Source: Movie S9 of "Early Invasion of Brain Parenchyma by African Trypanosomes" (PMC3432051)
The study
The authors infect C57Bl/6 mice with fluorescent African trypanosomes and use intravital confocal microscopy through a cranial window over the parietal cortex of anaesthetised animals to study where the parasites are and how the small brain vessels and blood cells respond at different times after infection.

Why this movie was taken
It is the 48 h time point after the lower dose (10^5 bloodstream forms, given into the peritoneum) of Trypanosoma brucei brucei 90-13 expressing mOrange; a companion movie shows 24 h. Red: parasites. Green: vessel lumen, filled with injected Alexa 647-albumin; blood cells exclude this dye and look dark, and fast-moving objects can be stretched into streaks. Blue: nuclei (Hoechst, all cell types). The caption says the field includes a postcapillary venule. Single panel, 56 frames, printed clock 0.00 to 89.65 s, about 1.6 s per frame. Scale bar probably 20 µm (given for the matching figure).

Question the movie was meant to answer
At this time after infection, what can be seen of parasites and host blood cells in and around the cortical vessels, and how do they behave?

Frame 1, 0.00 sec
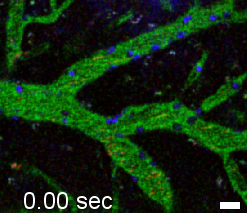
The postcapillary venules of the parietal cortex collect blood from capillaries and pass it into larger veins. Their endothelium, sealed by tight junctions, normally keeps plasma protein in the lumen and holds few white cells. Here albumin fills a branching tree about 18–36 µm wide, if the bar is 20 µm, joined by thinner vessels of about 6–12 µm. The surrounding tissue stays dark, so there is no gross plasma leak. Many compact Hoechst-stained nuclei, mostly 5–10 µm long, line the vessels at or just inside the albumin edge. They could be endothelial cells and pericytes, or leukocytes attached to the wall; a single frame cannot tell.

Forty-eight hours after infection, *T. brucei* is already in this circulation. mOrange parasites appear inside the albumin-filled lumen, as long streaks along two branches, which suggests carriage in fast flow, and as many short dashes in the lower branch, where speed or direction relative to the scan may differ. A spot beside a thin vessel at lower left could be a parasite outside the lumen or one in a poorly filled capillary. Specks in the tissue showing in several channels are probably autofluorescence.

Near the right-hand junction, a few round, roughly 10 µm bodies exclude albumin and contain faint Hoechst signal, as leukocytes would. Their sharp outlines suggest they are slow or attached. The coming frames can test whether they stay, roll or cross the wall, and whether any parasite stops or leaves the blood.

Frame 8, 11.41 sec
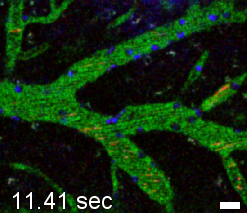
Over these 11 seconds, *T. brucei* keeps circulating through venules and capillaries while a few white cells stay put. The mOrange streaks change from frame to frame, and none holds its place in the large vessels, as expected for parasites swept along by blood; flow probably dominates over flagellar swimming here. The spot beside the lower-left vessel is gone by 1.63 s, and albumin later marks lumen at that site, so my extravascular option now looks unlikely. In the narrow vessel beside the lower branch, signal recurs from about 1.6 to 9.8 s and is gone by 11.41, either one delayed parasite or several passing.

The three dye-excluding, faintly nucleated bodies at the right-hand junction persist at nearly the same sites, which fits adherent leukocytes. In the upper branch, one bright nucleus shifts about 4 µm at the end while its neighbours hold still, so at least one of the nuclei lining the wall probably belongs to a slowly moving leukocyte rather than the vessel itself. No crossing or plasma leak is visible.

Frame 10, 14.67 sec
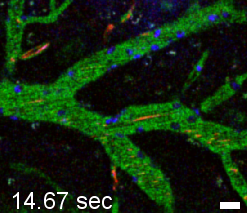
A leukocyte is now rolling along the upper venule. The nucleus that had shifted about 4 µm travels another 28 µm or so in 3.3 s, roughly 8–9 µm/s, close to the wall and toward the wide trunk. This is far below free flow and much faster than crawling, but slow for rolling: wild-type leukocytes in mouse muscle venules average about 33 µm/s on P-selectin (PMC3102115). Selectin bonds that form and break at the wall probably set the pace, though this movie shows no adhesion molecules. My "slowly moving" understated it. Neighbouring nuclei and the three dye-excluding cells at the right-hand junction hold their places, the latter still fitting firm adhesion.

*T. brucei* also enters several capillaries. By 14.67 s mOrange replaces much of the albumin in thin vessels near the upper branch and upper left, as expected when a parasite nearly fills the bore, so these need not be escapes into tissue. Beside the lower branch, signal returns at 13.04 s and persists at 14.67 s after the segment had filled with albumin, favouring repeated arrivals over one trapped cell.

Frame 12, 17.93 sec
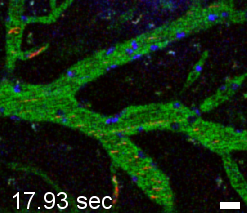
The rolling leukocyte is slowing. Its nucleus moves about 18 µm along the upper venule in the first 1.6 s but only about 8 µm in the next, falling from roughly 11 to 5 µm/s. It ends beside a nucleus that has not moved. Uneven speed is expected when a few adhesive bonds carry the load, and contact with a cell already attached might add drag; arrest is not shown yet. A faint nucleus also appears in the side vessel at the right at 17.93 s, possibly another leukocyte arriving. The dye-excluding cells at the right-hand junction still hold.

*T. brucei* keeps passing through the small vessels. Both parasite signals in capillaries above the upper branch are gone by 17.93 s, and one in the right side vessel shows only at 16.30 s, as expected for transit rather than lodging. Beside the lower branch, mOrange has now persisted for about 5 s while changing shape and position, with two separated spots at 16.30 s. This suggests slow passage, perhaps by more than one parasite, though one slowed, wriggling cell could contribute.

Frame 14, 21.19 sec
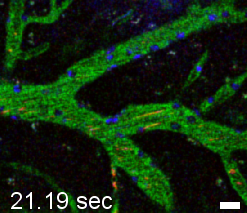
The leukocyte that seemed to be braking in the upper venule did not arrest. Its nucleus passes the stationary nucleus it had approached and covers about 13 then 16 µm, roughly 8–10 µm/s, ending beside another fixed nucleus. So the slowing I described was a transient pause, as expected when few adhesive bonds hold at once and shear breaks them. A second nucleus appears upstream at 19.56 s only, probably a faster passing cell.

The faint nucleus in the right side vessel is also a roller: it moves about 18 µm toward the main junction in 3.3 s, some 5–6 µm/s, while its neighbour stays still. At that junction the clearest dye-excluding cells hold, as does a similar one in the wide trunk. Rolling and firm adhesion thus coexist, with no crossing visible.

*T. brucei* stays intraluminal. The upper-left capillary parasite lingers through 19.56 s, then disappears, while mOrange beside the lower branch persists as separated spots for about 8 s, still favouring slow or repeated passage.

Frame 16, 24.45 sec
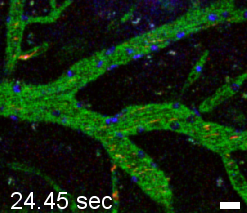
The rolling leukocyte in the upper venule has now nearly stopped. Its nucleus leaves the fixed neighbour it had reached, covers about 11 µm in 1.6 s (roughly 7 µm/s), then moves less than 1 µm in the next. This probably reflects more bonds holding at once, but after the earlier false brake it could be another pause.

The leukocyte in the right side vessel slows to about 2–3 µm/s, then is gone at 24.45 s, swept into the junction or out of focus. The dye-excluding cell in the wide trunk does not simply hold, as I wrote: it creeps 2–3 µm while wall nuclei stay fixed, nearer slow rolling than firm adhesion. The clearest one at the right-hand junction stays put.

In the upper-left capillary, *T. brucei* returns, reaching about 20 µm along the lumen, close to one parasite's known length. Beside the lower branch, the proximal segment empties at 22.82 s and refills, favouring successive arrivals over one lodged cell.

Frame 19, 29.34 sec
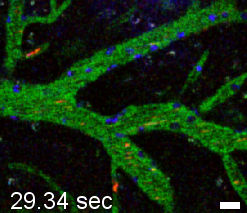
The rolling leukocyte in the upper venule was only pausing again. Its nucleus holds for about 3 s in all, creeps 2–3 µm by 27.71 s, then covers about 10–11 µm in 1.6 s (roughly 6–7 µm/s) toward the trunk. This gradual restart fits a tether giving way under shear without conversion to firm, probably integrin-based, adhesion. The creeping dye-excluding cell in the wide trunk is missing from 26.08 s, so it has probably detached or left focus. The two clear dye-excluding cells at the right-hand junction stay put, the firmly adherent contrast.

*T. brucei* still passes through small vessels in bursts. In the upper-left capillary, mOrange is absent at 26.08 and 27.71 s and back at 29.34 s, supporting successive arrivals. A streak at 26.08 s near the top lies where albumin had marked a thin vessel, so it is probably intraluminal. Beside the lower branch, several spots become one compact signal, so more than one parasite is likely, with slow passage or brief lodging both possible.

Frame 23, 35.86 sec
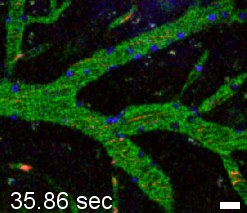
The rolling leukocyte in the upper venule has made its longest stop so far: its nucleus moves no more than about 2 µm in 6.5 s, whereas earlier pauses lasted about 3 s. Adhesion is probably strengthening toward arrest, though the preceding stop-and-go keeps another release possible. A second leukocyte seems to settle at the far end of the same venule. Its nucleus slid in at the edge of the field from about 20 s, advanced a few micrometres and has barely moved since 34 s. Both clear dye-excluding cells at the right-hand junction still hold and have now passed 30 s, a usual cut-off for calling a leukocyte adherent (PMC3610295), so slowed and attached leukocytes share the venular wall.

*T. brucei* keeps draining through the capillaries. In the upper-left one, mOrange vanishes at 30.97 s, returns at 34.23 s and lies at the mouth of the larger vessel at 35.86 s. If this is one parasite, it covered about 15 µm in 1.6 s. Beside the lower branch, several spots now extend up to the venule, strengthening successive passage over lodging. New signals in the top and lower-left capillaries line up with albumin-marked lumen, so the parasites still appear intravascular, with no crossing visible.

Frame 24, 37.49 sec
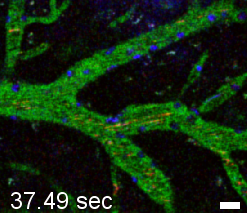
*T. brucei* clears from three capillaries within 1.6 s. The mOrange signals in the top and lower-left capillaries and at the upper-left capillary mouth are gone, while albumin still marks all three lumens, so these parasites were in transit, not lodged. In the venule running to the right-hand junction, mOrange now forms lines spanning up to about 60 µm. One trypanosome is only about 20–25 µm long, so fast flow probably stretches the signal during scanning, or several parasites travel in line. Beside the lower branch, the spots change again to one compact signal, still fitting slow or repeated passage.

The leukocyte in the upper venule has not released: nuclei there stay within about 1 µm, extending its stop to roughly 8 s, which makes arrest more likely. The two dye-excluding cells at the right-hand junction also hold. By contrast, a Hoechst streak about 15 µm long appears along the right side vessel, probably a nucleated blood cell passing too fast to roll. No crossing is visible.

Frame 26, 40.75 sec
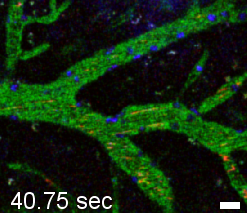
The leukocyte in the upper venule has released again, so I leaned too far toward arrest. After its roughly 8 s stop, the nucleus nearest the trunk moves about 5 µm, then 6–7 µm toward the trunk (about 3–4 µm/s), while the nucleus across the lumen stays fixed. Slow rolling probably means its bonds still turn over under shear without firm attachment. The two dye-excluding cells at the right-hand junction still hold. The Hoechst streak in the side vessel is gone by 39.12 s, as expected for a free-flowing cell.

*T. brucei* signal beside the lower branch, nearly continuous since about 13 s, shifts to lie farther from the venule and is gone at 40.75 s, arguing against permanent lodging. The upper-left capillary shows a parasite only at 39.12 s. In the vessel at lower right, bent mOrange shapes could reflect flagellar undulation, though movement during scanning could also bend them. All remain apparently intravascular.

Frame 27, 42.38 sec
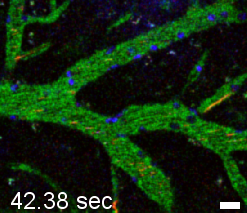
The leukocyte in the upper venule keeps rolling at a steady, slow pace. Its nucleus covers another 5–6 µm (about 3.5 µm/s) and reaches the mouth of the trunk, while the nucleus across the lumen holds its place. The similar speed over three intervals suggests that bonds are forming and breaking at a balanced rate, rather than the earlier jumps and pauses. The two dye-excluding cells at the right-hand junction remain in place, still firmly adherent.

*T. brucei* has cleared the lower-right vessel, so the bent parasites there were not lodged, although their shape remains ambiguous. In the right side vessel, mOrange now forms a straight line about 30 µm long close to one wall. That exceeds one parasite's known length, so it is probably stretched by flow or more than one cell in line; attachment is not shown. A roughly 20 µm parasite signal reappears along the upper-left capillary to its mouth, and mOrange returns beside the lower branch, farther from the venule, supporting repeated arrivals. No crossing is visible.

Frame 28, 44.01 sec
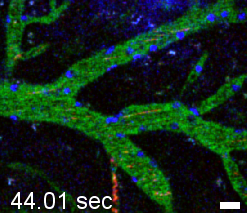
The rolling leukocyte in the upper venule speeds up as it enters the wide trunk. Its nucleus moves about 10 µm in 1.6 s (roughly 6 µm/s, against 3.5–4 µm/s before), while the nucleus across the lumen stays fixed. Merging flow at the junction may load its bonds harder, though this cell has also sped up before without one. The two clear dye-excluding cells at the right-hand junction hold. The one on the lower wall now shows a clearer Hoechst-stained nucleus, supporting its leukocyte identity. The whole Hoechst channel, tissue background included, is about twice as bright in this single frame while albumin and mOrange do not change, so this is an imaging fluctuation and not a cellular change.

*T. brucei* now occupies about 50 µm of the capillary beside the lower branch, in a broken chain reaching the venule. That is more than two parasite lengths, so several probably travel in single file. The line in the right side vessel is gone, arguing against attachment there, and a roughly 40 µm line appears in the venule leading from the right-hand junction. No crossing is visible.

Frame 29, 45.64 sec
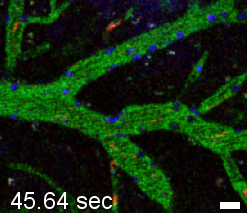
The leukocyte that sped up on entering the trunk brakes again almost at once. Its nucleus moves only about 1 µm (under 1 µm/s, against 6 before), while the nucleus across the lumen stays put. Any extra pull from merging flow was therefore brief, and its bonds probably still hold and slip in turn; one interval cannot show arrest. The two clear dye-excluding cells at the right-hand junction hold. Hoechst is back to its earlier level throughout the field, so the previous brightening lasted one frame and says nothing about the cells.

*T. brucei* in the capillary beside the lower branch separates into two signals about 30 µm apart, with albumin refilling between them, supporting several parasites in file rather than one lodged cell. Another parasite appears above the upper branch as a curved signal about 20 µm long. Its lumen is poorly filled, but albumin continues from one end, so it is probably in a capillary rather than tissue. The upper-left capillary mouth clears, and mOrange returns along the right side vessel. No crossing is visible.

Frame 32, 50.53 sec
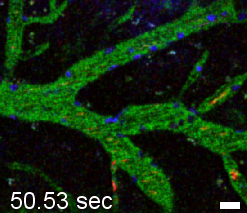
The rolling leukocyte leaves the trunk entrance, ending the stop I had begun to see there. Its nucleus is absent by 47.27 s while the wall nuclei around it hold, so its bonds probably failed and flow carried it off, or it left focus. At the right-hand junction the two adherent leukocytes stay put. A third, smaller dye-excluding body lies between them at 50.53 s; it may be a newly caught blood cell, but one frame cannot show attachment.

*T. brucei* has gone from the curved site above the upper branch, and albumin refills that segment, confirming a capillary rather than tissue. The capillary beside the lower branch empties completely at 48.90 s and then holds two signals, strong support for repeated arrivals. In the lower-right vessel, looped and compact shapes come and go, perhaps coiled parasites. In the right side vessel, a line of about one parasite length barely shifts over 1.6 s, suggesting a slowed parasite, although a second could have replaced the first. No crossing is visible.

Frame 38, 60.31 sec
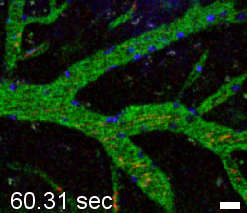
The venular wall now carries mostly attached leukocytes, some of which are slowly changing position. Both clear dye-excluding cells at the right-hand junction move about 1 µm or less over these 10 s, yet the one on the lower wall has drifted about 4 µm since the movie began. The smaller third body is gone by 52.16 s, so it was passing, not newly caught. No nucleus rolls along the upper venule. At the fork where the upper venule meets the trunk, a nucleus that was faint at the start has crept about 8 µm round the wall and now stands out brightly. It is probably a leukocyte crawling further into the imaged plane, which a fixed wall cell would not do.

*T. brucei* slows in the capillary above the upper branch that carried the curved parasite earlier. mOrange replaces albumin there from 55.42 to 58.68 s, then albumin refills the lumen: a tight, transient fit lasting a few seconds. Beside the lower branch the capillary clears around 55–57 s, then signal returns at its distal end, again successive arrivals. The slowed parasite in the right side vessel is gone by 52.16 s. At 60.31 s, Hoechst overlaps mOrange in the upper-left capillary; this could be parasite DNA or a host cell alongside. No crossing is visible.

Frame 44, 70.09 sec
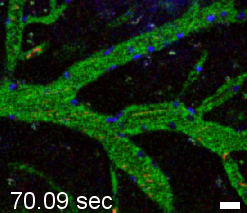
Leukocyte adhesion on the venular wall is stable in this interval. The two clear dye-excluding cells at the right-hand junction shift only about 1 µm in another 10 s while parasites and blood stream past, so adhesion resists the flow even though position is not strictly fixed. Nuclei along the upper venule shift by no more than about 1–2 µm, and no roller replaces the one lost earlier. The bright nucleus at the fork with the trunk stays, still edging round the wall by about 1 µm, as a slowly crawling cell would.

*T. brucei* still travels the capillaries in bursts. Beside the lower branch, the lumen is nearly empty at 61.94 s, holds a broken chain about 50 µm long at 65.20 s and is clear again at 66.83 s, so several parasites passed quickly without lodging. Above the upper branch, mOrange shifts about 9 µm from 65.20 to 66.83 s, then vanishes; if this is one parasite, it moved slowly. In the upper-left capillary, a Hoechst line remains at 63.57 s without clear mOrange, favouring a host cell alongside the parasite over parasite DNA alone. No crossing is visible.

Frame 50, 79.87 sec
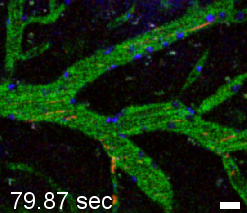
*T. brucei* still moves through the small vessels in pulses. The upper-left capillary clears by 71.72 s and its albumin stays. mOrange in the right side vessel lasts only from 74.98 to 76.61 s before albumin refills it. Beside the lower branch, a compact signal holds nearly the same site at 73.35 and 74.98 s, extends nearer the venule at 76.61 s, dwindles to a small spot at 78.24 s and is followed by two separate signals at 79.87 s. This fits brief slowing, then new arrivals, not permanent lodging.

In the capillary above the upper branch, Hoechst overlaps mOrange for two frames. Similar overlap appears beside the lower branch, so parasite DNA is more plausible than I allowed earlier for the upper-left capillary. A Hoechst spot without clear mOrange at 79.87 s may instead be a host cell.

Both clear dye-excluding leukocytes at the right-hand junction stay attached, and no clear roller appears. The one on the lower wall creeps about another 1 µm in 10 s, roughly 6 µm since the start, so it is probably crawling or being dragged slowly rather than fixed. A roughly 22 µm mOrange line near the upper venule wall is too new to show attachment. No crossing is visible.

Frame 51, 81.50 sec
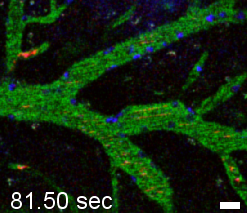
*T. brucei* keeps passing through the capillaries, and none of the suspected holds lasts. The roughly 22 µm mOrange line near the upper venule wall is gone after 1.6 s, which argues against attachment. The capillary beside the lower branch has emptied of both its signals and keeps its albumin. Meanwhile parasites appear in the upper-left capillary, where about 18 µm of mOrange displaces albumin near the mouth, and in the lower-left one. In the lower-right vessel, two compact signals could be coiled or end-on parasites. Lines of 30 µm or more in the venule leading from the right-hand junction again suggest stretching by fast flow.

The Hoechst spot in the capillary above the upper branch has also gone, so it was a passing cell, not a wall nucleus.

At the right-hand junction all three dye-excluding leukocytes seen in the opening frames are still attached. The bright nucleus at the wall beside them has slid about 8 µm along it since the start, so it probably belongs to another crawling leukocyte rather than to the endothelium. No crossing or plasma leak is visible.

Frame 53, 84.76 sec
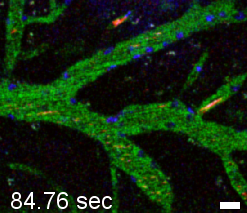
*T. brucei* returns to the capillary above the upper branch, which was clear at 81.50 s. mOrange displaces albumin over about 30 µm at 83.13 s, then over a more compact 15 µm stretch, with a Hoechst spot now at one end. The first length exceeds one parasite, so two in file or one moving during the scan are possible. Hoechst overlapped mOrange before lying beside it, leaving parasite DNA and a host cell in tow both open.

In the upper-left capillary, the parasite shifts toward the mouth and is gone by 84.76 s. An elongated dye-excluding core behind it is probably one or more red cells squeezing through in single file. The lower-left parasite lasts one more frame, then also leaves. A new, roughly 25 µm straight line in the right side vessel fits one stretched trypanosome.

The three dye-excluding leukocytes at the right-hand junction show no clear movement in these 3 s, so adhesion persists while any creeping is too slow to see at this interval. No crossing is visible.

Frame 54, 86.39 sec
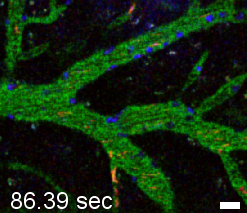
*T. brucei* enters the capillary beside the lower branch as another train. The lumen held no clear mOrange at 84.76 s and now carries a broken chain about 60 µm long reaching the venule. At nearly three parasite lengths, this again implies several trypanosomes in single file, delivered in a burst.

In the capillary above the upper branch, the signal now lies about 15–17 µm farther along, where the Hoechst spot had been, and albumin refills the lumen behind it. If this is the same parasite, it moves at about 10 µm/s, and the Hoechst-stained body has moved on ahead or left focus, which slightly favours a host cell travelling separately. The line in the right side vessel has cleared, so that parasite was in transit too.

The three dye-excluding leukocytes at the right-hand junction stay attached against the flow. A faint Hoechst streak near the lower one is probably a nucleated blood cell passing quickly. No crossing or plasma leak is visible.

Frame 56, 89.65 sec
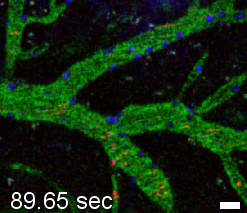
*T. brucei* ends the movie as it began, circulating inside the vessels. The train beside the lower branch clears from its venular end first, leaving about 28 µm of mOrange, then two signals about 30 µm apart with albumin between them. In the capillary above the upper branch, mOrange spans about 34 µm at 88.02 s, including lumen that had just refilled, then vanishes. That makes successive parasites likelier than the single onward mover behind my 10 µm/s estimate. Hoechst overlaps mOrange at one end there, and a Hoechst spot remains afterwards, so DNA and host cell both stay possible. Brief signals in the right side and lower-left vessels also clear.

The three dye-excluding leukocytes at the right-hand junction remain attached to the end, but not strictly in place: the one on the lower wall has drifted about 7 µm in 90 s and the others 2–3 µm. The nucleus that settled at the far end of the upper venule is also still there, about 55 s after it stopped. At 48 h, this movie therefore shows intravascular parasites alongside rolling, adherent and probably crawling leukocytes. No crossing or gross plasma leak is visible, although 90 s could miss rare or slow entry.

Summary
Cortical venules collect blood from capillaries, and their endothelium retains albumin while catching leukocytes from the flow. Throughout the 90 s, *T. brucei* circulates in both. mOrange streaks change every frame in venules, and parasites briefly displace albumin in narrow capillaries (upper-left, 24.45 and 42.38 s), which later refill. Even the longest signal, beside the lower branch from about 13 to 39 s, clears.

Leukocytes interact with the wall in several ways. One rolls along the upper venule from about 10 s at up to 11 µm/s, stops for about 8 s (29–37 s), restarts and disappears by 47.27 s. Another nucleus slides in at the far end of that venule from about 20 s, settles by 34 s and stays to the end.

Many of the compact nuclei lining the walls are probably attached leukocytes that creep. The dye-excluding cell on the lower wall near the right-hand junction moves about 7 µm in 90 s, while its two neighbours shift only 2–3 µm. Several wall nuclei move 4–10 µm beside others that move less than 1 µm, and the one at the fork of the upper venule also becomes much brighter, probably as it enters the imaged plane. Albumin outside the vessels does not rise.

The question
The movie answers it partly. It clearly shows many parasites inside venules and capillaries at 48 h, moving with blood and slowing only transiently (0.00, 24.45, 42.38, 89.65 s). The 24 h companion shows far fewer, although it is one field whose display gain may differ. The movie also shows nucleated blood cells rolling (11–45 s), adhering and probably crawling (compare 0.00, 42.38 and 89.65 s). No parasite or leukocyte visibly crosses the wall, and no gross plasma leak appears. It cannot exclude parasites already in the tissue, rare or slow crossing, or events outside this plane; small autofluorescent specks could also hide a parasite. Leukocyte type, and whether infection caused the adhesion, need markers and uninfected controls: in sham-operated mice, venules under a cranial window already show rolling but not adhesion (PMC3610295).

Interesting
1. Probable crawling at about 3–6 µm/min. Most creeping nuclei drift the way the rolling cells go, so flow may simply drag loosely attached cells. One on the lower wall of the right-hand venule moves about 5 µm the other way, away from the trunk, which suggests active migration. Slow displacement is fairly certain because other nuclei barely move; cell type and mechanism are not. Monocytes crawl in brain postcapillary venules of uninfected mice, sometimes against flow (PMC7062284), so this need not be a response to infection. Ly6C/Ly6G labels, flow tracking and LFA-1 or Mac-1 blockade would test it.

2. Rolling with repeated stops but no lasting arrest in one cell, while another settles in the same venule. Selectin bonds may hold the first while integrin activation stays insufficient. The motion is clear; the mechanism is a guess. Many tracked cells with selectin or integrin blockade would test it.

3. Parasites arriving in bursts in one capillary (44.01, 65.20, 86.39 s). Uneven branching, transient plugging or red-cell spacing could bunch them. Repeated arrivals are likely, but individual parasites cannot be followed at 1.6 s per frame. Faster imaging with labelled red cells and inert beads would separate flow effects from parasite behaviour.

